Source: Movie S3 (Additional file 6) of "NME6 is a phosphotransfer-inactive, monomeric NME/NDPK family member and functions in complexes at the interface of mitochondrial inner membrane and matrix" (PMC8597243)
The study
The authors characterise NME6, a little-studied member of the nucleoside diphosphate kinase (NME) family, in cultured human cells. They examine its isoforms, biochemistry, place in the cell, effects of changing its level, and protein partners.

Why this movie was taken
It is one of three live-cell time-lapses, each in a different cell line, made to follow tagged NME6 over time. RKO cells were transiently transfected 24 h before filming with the 186-amino-acid NME6 isoform fused to GFP (green); not every cell need express it. MitoTracker, added 20 min before filming, labels mitochondria (red). Confocal imaging, live at 37 °C; the methods give z-stacks of 10 planes. Layout: merge top left, green alone bottom left, red alone bottom right, top right empty. Images every 15 min for 24 h, according to the caption; the printed clock reads only about 21 s by the end, so it does not match and should not be trusted. No scale given.

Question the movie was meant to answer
Where is the NME6-186-GFP signal relative to the MitoTracker label, and does this change over 24 h?

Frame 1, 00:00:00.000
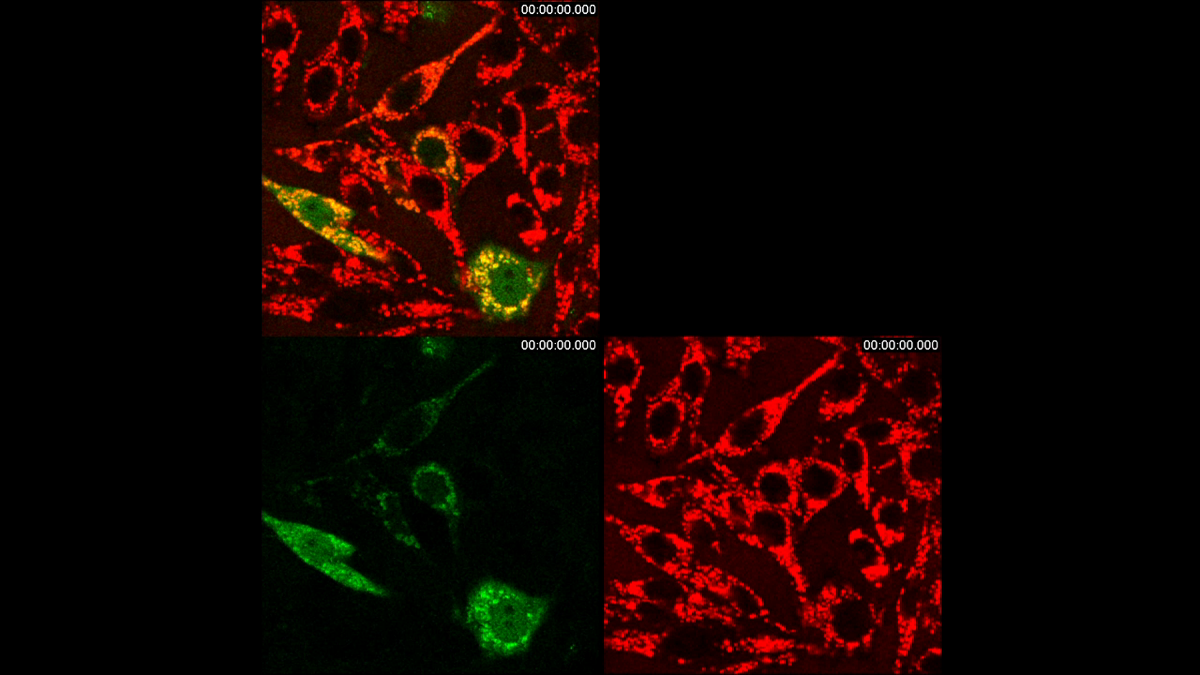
Mitochondria in these RKO colon carcinoma cells form granules and short rods around the nucleus and along the cell processes. MitoTracker accumulates according to membrane potential, so its strong uptake in nearly every cell suggests the organelles are energised. NME-family enzymes classically pass phosphate between nucleoside tri- and diphosphates, though not every member is equally active. Most mitochondrial proteins are made in the cytosol and imported. The experiment asks whether the 186-residue NME6 isoform goes to mitochondria and stays there for a day.

Transfection has produced a mosaic, with a few cells expressing NME6-GFP at very different levels. In the dim elongated cell, the fusion follows the MitoTracker pattern and leaves the nucleus dark; the small rounded cell has a mitochondrial ring with weak nuclear signal. The two brightest cells also carry GFP on mitochondria, but a diffuse pool fills their cytoplasm and nucleus, sparing small nuclear spots that are probably nucleoli. Neighbours bright in MitoTracker but lacking GFP argue against bleed-through.

Mitochondria therefore seem to be the preferred site, with overflow when expression is high. Saturated import is one possible explanation; free GFP from cleavage, or a genuine extramitochondrial pool, could look the same. At roughly 48 kDa, the fusion could enter nuclei slowly by diffusion.

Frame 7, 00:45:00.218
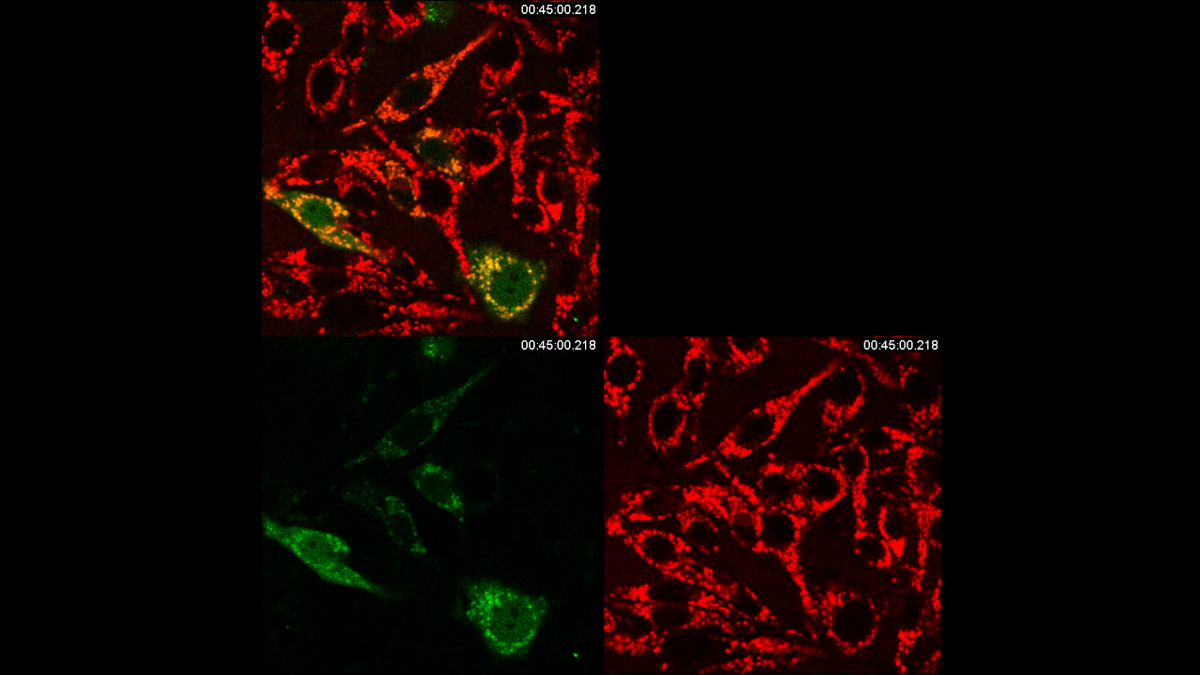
NME6-GFP stays with its mitochondria as the cells reshape over these 45 minutes; the printed stamps advance in 15-minute steps, matching the caption. The clearest test is the small rounded cell: its mitochondrial ring opens into two clusters on opposite sides of the nucleus as the cell becomes more oval, and the GFP pattern reorganises with the MitoTracker. The faint cell beside it also shows fusion protein around a dark nucleus. This shared movement supports association with the organelles, probably while motor proteins and cell-shape changes reposition them, though it cannot distinguish matrix from outer surface.

The two strongest expressers keep their diffuse cytoplasmic and nuclear pool, so the overflow neither clears nor visibly spreads on this timescale.

MitoTracker dims modestly, in cells with and without GFP, but remains punctate. Bleaching, dye loss or focus change is therefore at least as plausible as reduced membrane potential, and nothing ties the dimming to NME6.

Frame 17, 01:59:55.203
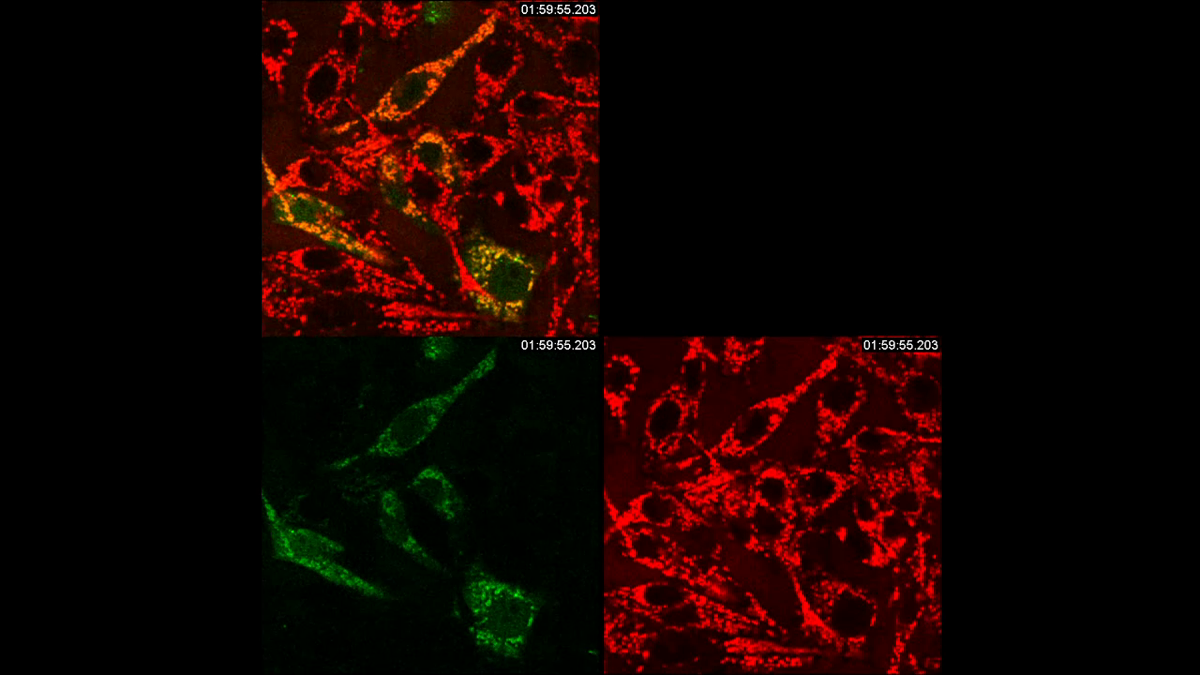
NME6-GFP stays with the mitochondria as these motile cells rearrange them again. In the small expressing cell, the two mitochondrial clusters give way to a cap curving around one side of the nucleus, and the fusion takes the same arc. Its faint neighbour stretches into a spindle with mitochondria gathered mainly at one end. GFP marks that cluster, but a weak diffuse signal now also crosses the nucleus, which looked dark before. Overflow may therefore not need very high expression, although a different optical slice could also reveal it.

The large expresser near the neighbouring cell's long process is losing its diffuse pool. Its nuclear GFP falls step by step to little more than half of what it was at 45 minutes, while its granules lose only about a tenth, so the mitochondrial share grows. The other strong expresser keeps its nuclear haze almost unchanged, which argues against a detection change. Import of the excess or faster turnover outside mitochondria could explain it; export alone would not thin the cytoplasm.

The granules sharpen abruptly at the end, when MitoTracker brightens in cells with and without GFP and its background rises; that part is probably focus. The earlier MitoTracker dimming was therefore not a sustained loss of dye or membrane potential.

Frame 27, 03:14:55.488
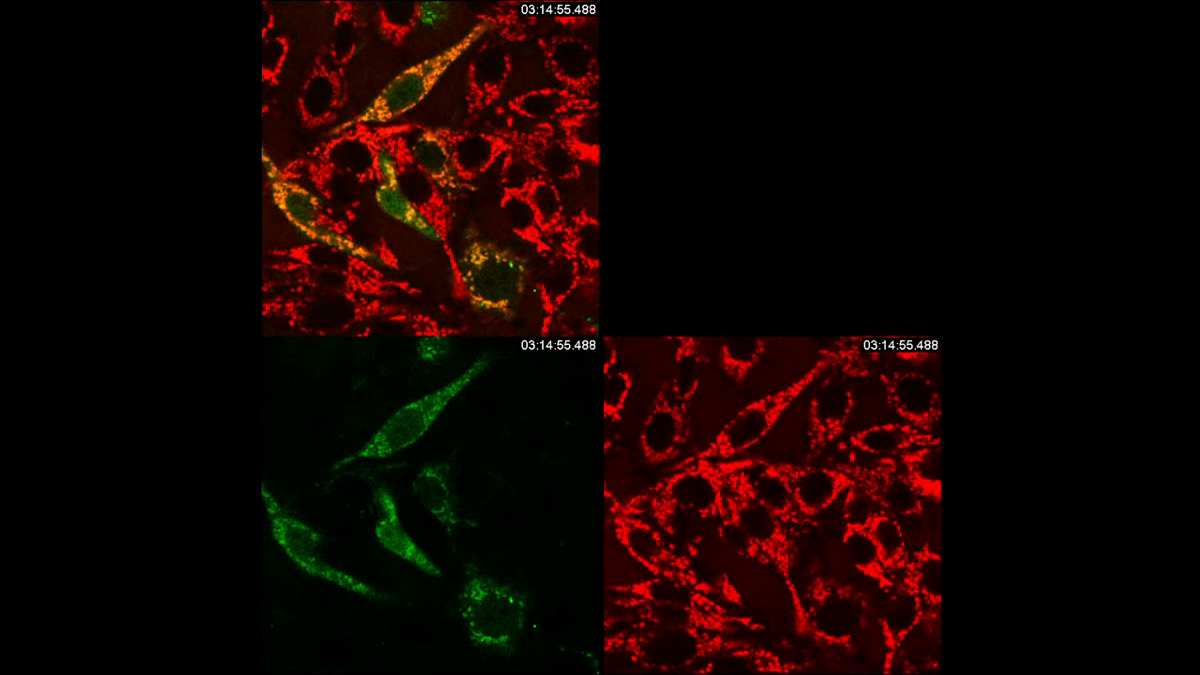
NME6-GFP levels now diverge between cells while the mitochondrial association persists. The spindle-shaped cell brightens steadily as it narrows, and diffuse fusion fills its nucleus and its tips, which contain few mitochondria. Continued synthesis outpacing import could explain this, but a compacting, thicker cell would also concentrate the signal in the optical section. The small cell beside it, whose mitochondria spread back around the nucleus, grows dimmer.

The large expresser goes on losing its cytoplasmic and nuclear haze while its granules remain: its nuclear signal drops by about another third. Because other cells brighten meanwhile, a field-wide detection change cannot explain this; turnover, import of the excess or flattening might. A few intense GFP spots beside its nucleus have little matching MitoTracker, and are possibly aggregates or proteins being cleared, though nothing here identifies them.

The long elongated cell keeps GFP on its mitochondria, but its nuclear haze doubles while its granules gain about a quarter. The overflow therefore grows in one cell as it shrinks in another, which fits each transfected cell running its own balance of synthesis, import and turnover.

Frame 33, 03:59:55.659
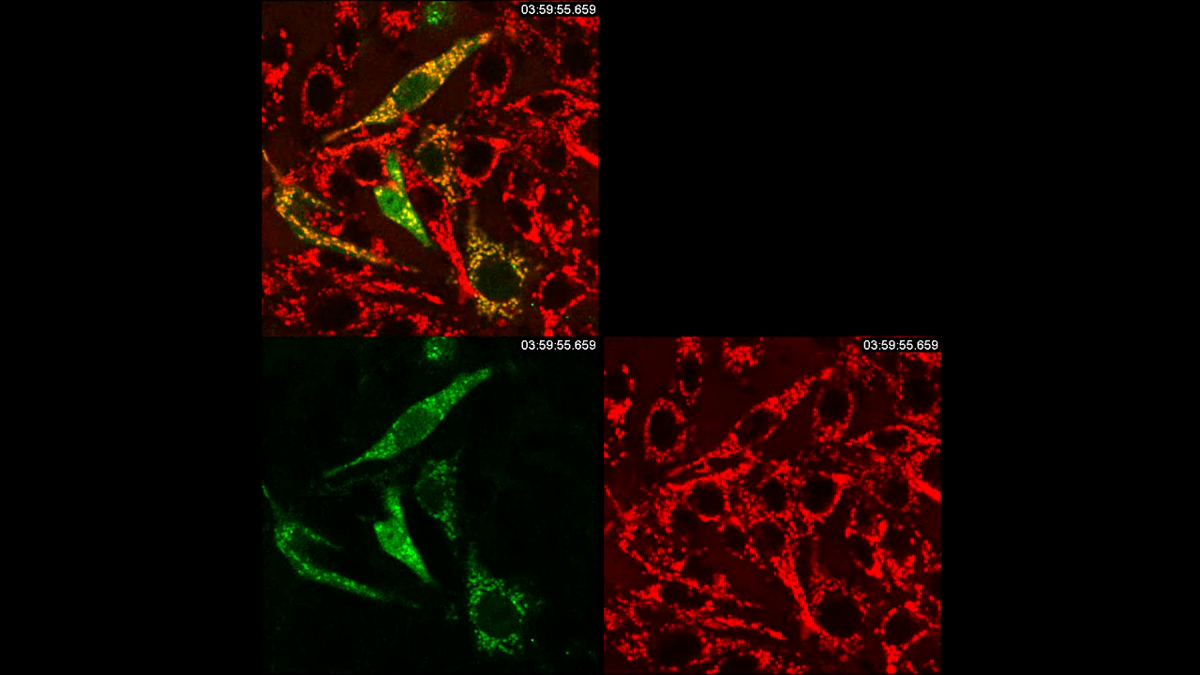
NME6-GFP remains on mitochondria, but its diffuse pool changes differently from cell to cell. The spindle-shaped cell brightens further, and the fusion fills its nucleus, sparing a small spot that is probably a nucleolus, and a thin process with few mitochondria. Its mitochondria now run along one flank of the nucleus as the cell reshapes. Continued synthesis beyond import capacity fits, as does protein concentrated by compaction.

The curved, elongated expresser near the field edge goes the other way: its nuclear haze fades by about a quarter over the last half hour while its mitochondria brighten. Such a quick change could reflect a shifted optical slice rather than export or degradation.

The large expresser spreads its mitochondria as discrete granules around the nucleus and into a short process, with GFP following. The small cell's GFP granules recover, so its earlier dimming was not lasting protein loss. MitoTracker background rises at the end, so the finer granularity across the field does not establish fission.

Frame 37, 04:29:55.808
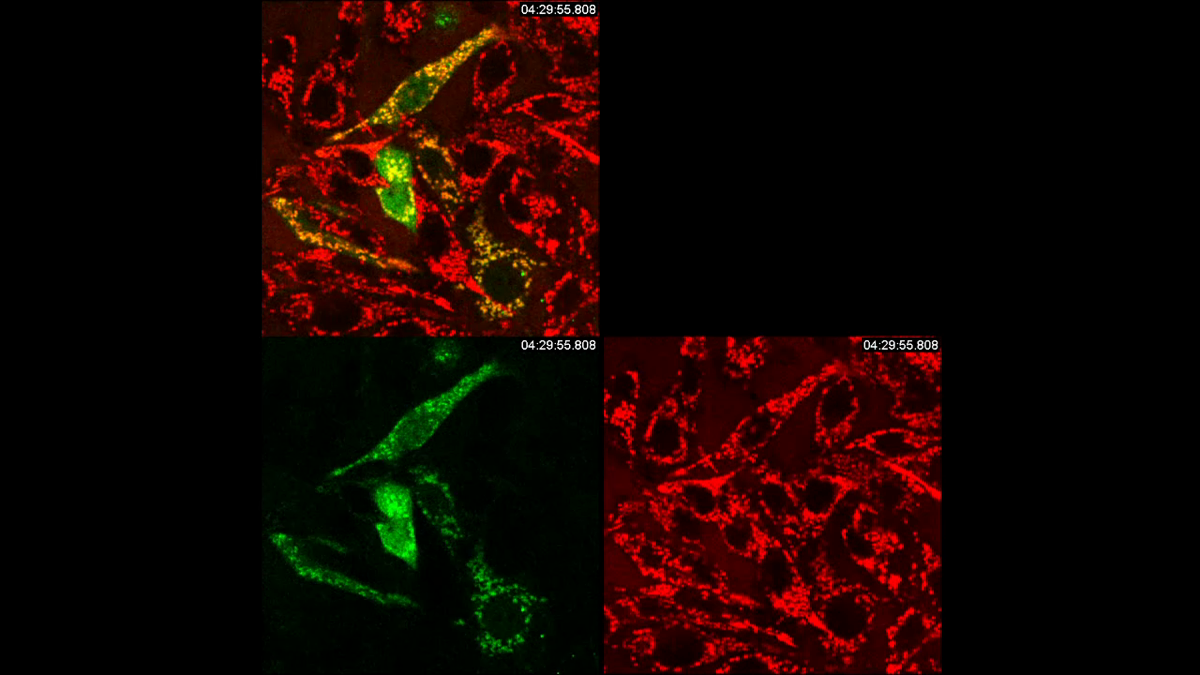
The strongest NME6-GFP expresser is reshaping its whole body, and both its mitochondria and its diffuse fusion pool go along. It pulls in its pointed tail, while the thin process at the other end swells into a second lobe, joined to the nucleus-containing part by a waist. Mitochondria, sparse in that process before, now cluster in the lobe with strong GFP. This looks like cytoplasm and organelles shifting as the cell contracts or migrates between neighbours, probably through actomyosin. I see one nucleus, in the original part, so the waist is not evidence of division. The cell brightens as it shortens and thickens, giving more weight to compaction, though synthesis may contribute.

Elsewhere the association holds: the small cell narrows around its nucleus with GFP still on its flanking mitochondria, and the large expresser's granules still match MitoTracker while its nucleus stays dim. Its rare intense GFP spots persist without clear MitoTracker, so they remain unidentified.

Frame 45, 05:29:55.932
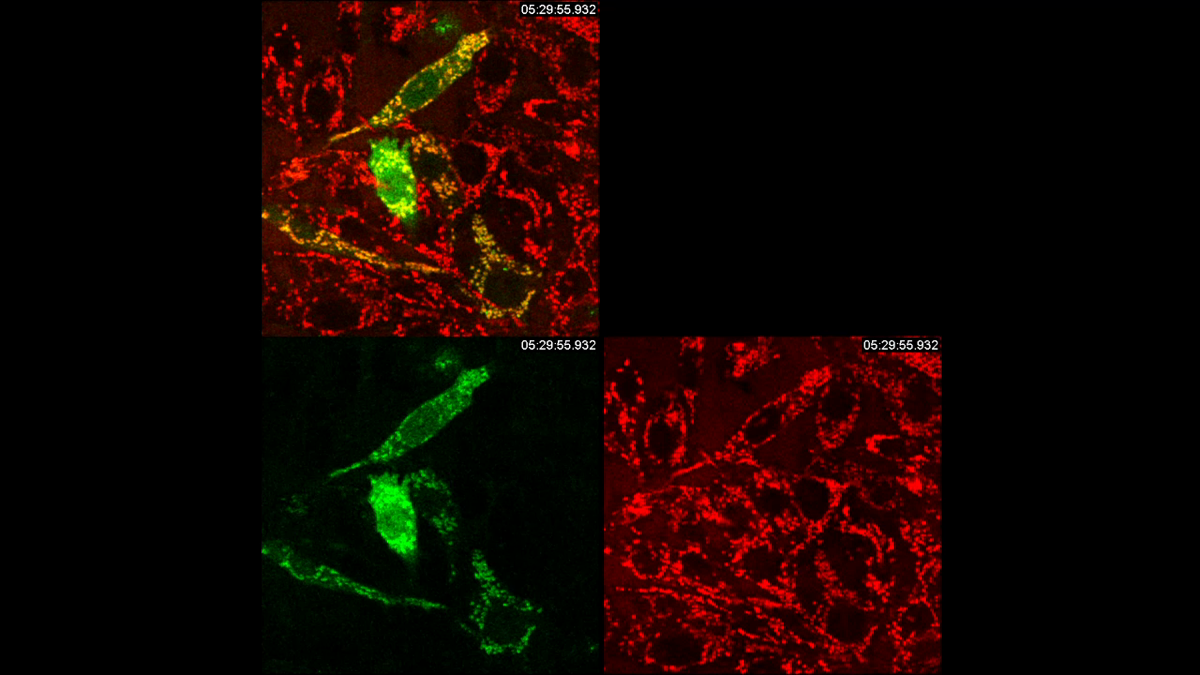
The strongest NME6-GFP expresser gathers its two lobes into one compact body, and its mitochondria stay labelled throughout. The waist fills gradually and is nearly gone by the end, leaving a single nucleus with fusion-bright mitochondria at both poles, which confirms that this was no division. Mitochondria with little GFP sit in the notch, so a neighbour probably indented or overlapped the cell there, alongside any actomyosin contraction. Short ragged projections appear at one end late on; they could be new protrusions or retraction fibres. Diffuse fusion still fills the cell, so compaction does not drive the excess into mitochondria.

The curved expresser near the field edge extends a thin process, and GFP-labelled mitochondria occupy it, probably carried along microtubules. Its nuclear haze is visible again, which favours an optical-slice change over export or degradation for the earlier loss.

MitoTracker dims slightly across the field at a steady background, in GFP-negative cells too, so this looks like bleaching or dye loss and is not evidence of an NME6 effect.

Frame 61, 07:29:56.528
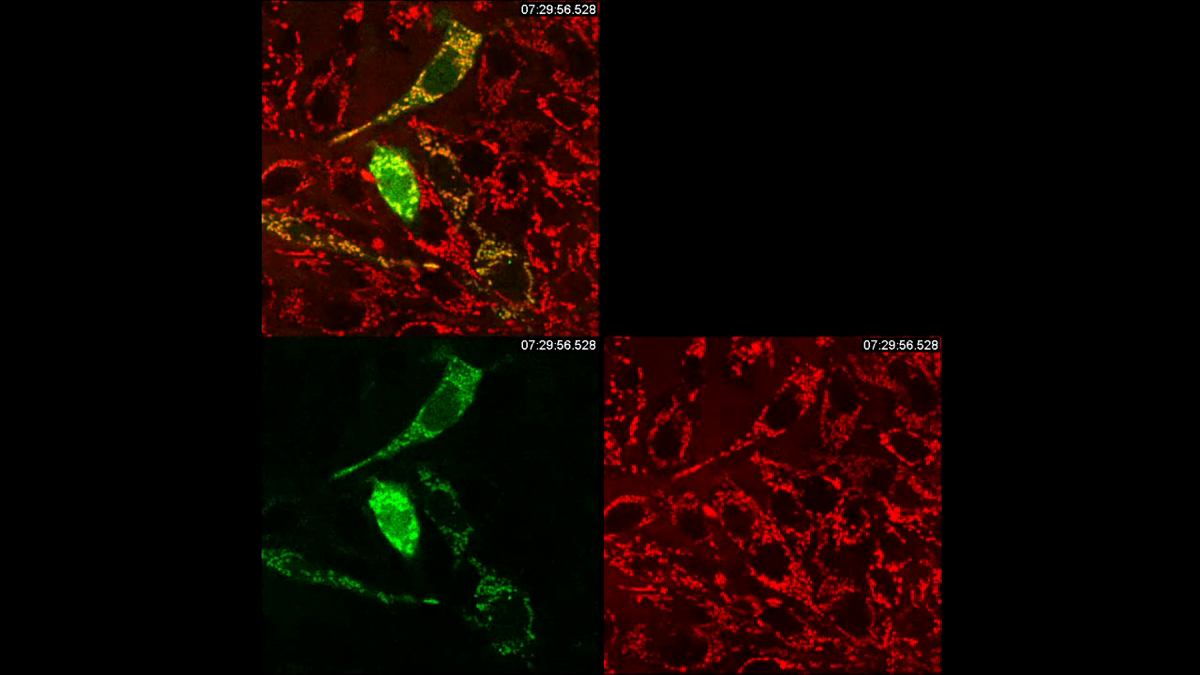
NME6-GFP stays with the mitochondria as the long tapered expresser becomes more polarised. Its nucleus advances into a widening end while the tail tip stays almost fixed, so the process between them lengthens and thins. This fits the start of migration with a rear still attached, probably driven by actomyosin, though the cell has not visibly pulled its tail free. Fusion-bearing mitochondria crowd the wide end and line the tail, and diffuse GFP remains in the nucleus.

The strongest expresser withdraws most of its ragged projections by the end and becomes a smooth oval, so they were short-lived, whether protrusions or retraction fibres. Its diffuse pool persists.

The large expresser dims and gathers many mitochondria to one side of its nucleus, while a few GFP spots still lack clear MitoTracker. The curved cell's thin process thins out to scattered mitochondria, including a GFP-bright rod near its tip. Transport, thinning or a focus shift could each explain this.

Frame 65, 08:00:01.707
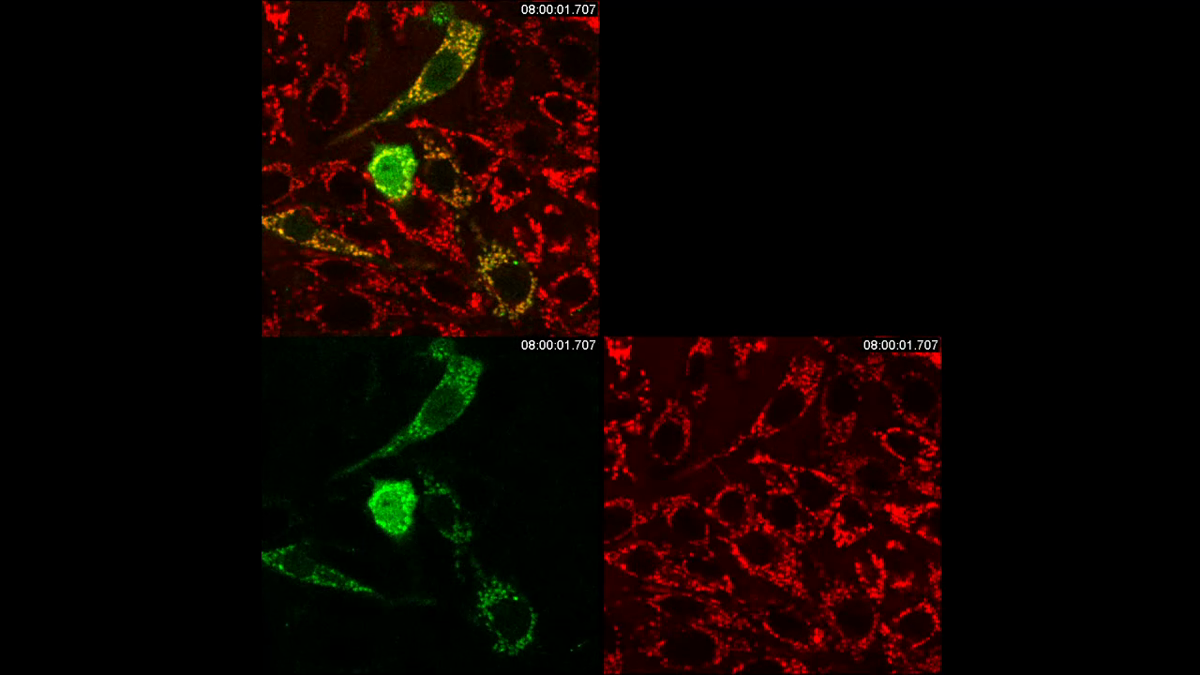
The strongest NME6-GFP expresser looks rounder, its oval body shortening into a compact polygon, but its lower process is probably hidden rather than withdrawn. A faint diffuse trace still runs from the body to the same tip, so the cell seems to keep its lower attachment while its thick body stands above it. Its mitochondria, previously massed toward the poles, appear as a ring around the nucleus and keep their GFP. A nucleus with a probable nucleolus remains visible, so this is not mitosis so far. Short spikes reappear at its corners, so the projections had not gone for good.

The long tapered expresser's wide end now touches a separate expressing cell at the field edge. That cell has been in view since the start as a blurred, granular GFP patch with little clear MitoTracker; it only looks like a lobe because the two cells have met.

The tapered cell's tail and the curved cell's thin process both fade, in MitoTracker as well as GFP, while nuclear outlines sharpen across the field and MitoTracker background drops abruptly. A higher optical slice explains these together, so I would not read them as mitochondrial withdrawal. The large expresser keeps GFP on its perinuclear granules and an intense spot by its nucleus.

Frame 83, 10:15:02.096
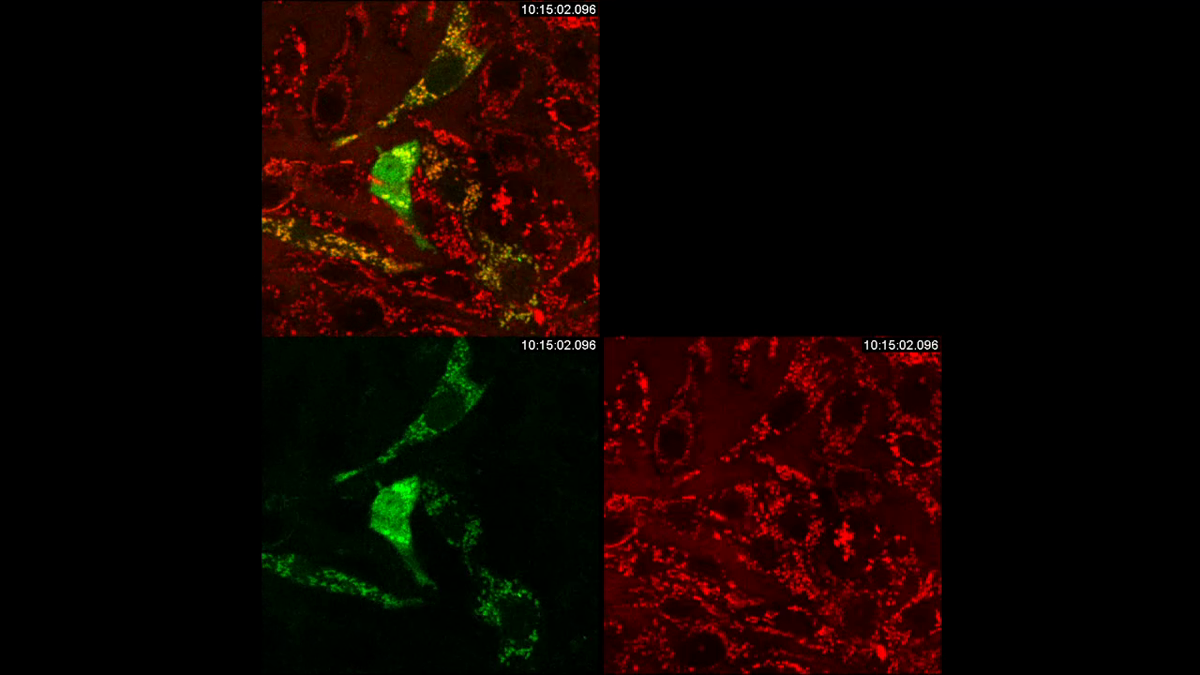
The strongest NME6-GFP expresser shows its long lower process again, filled more strongly than before. Through the first hour of compactness a faint trace marked the same tip, so this is an attached process refilling and coming back into the optical slice more than a new protrusion. The cell is in interphase, and its body stretches toward that anchor, probably by actomyosin. Its mitochondria gather at opposite ends of the body with their GFP, while the process carries mostly diffuse fusion, suggesting that cytosol fills it before many organelles enter.

The long tapered expresser forks at its wide end, and GFP-labelled mitochondria occupy both arms; the separate expressing cell beside it drifts out of the slice. Its nuclear haze falls by about a third, more than its granules dim, so its overflow is shrinking. The tail now shows a gap before its still-labelled tip, from thinning or leaving the focal plane. In the curved cell, GFP-bearing mitochondria fill the lengthening process and nuclear haze weakens. The large expresser keeps an intense GFP spot without matching MitoTracker beside its nucleus.

A GFP-negative neighbour has a dense MitoTracker clump, possibly mitochondrial collapse or rounding. Nuclear outlines blur as background rises, so a lower slice accentuates the processes.

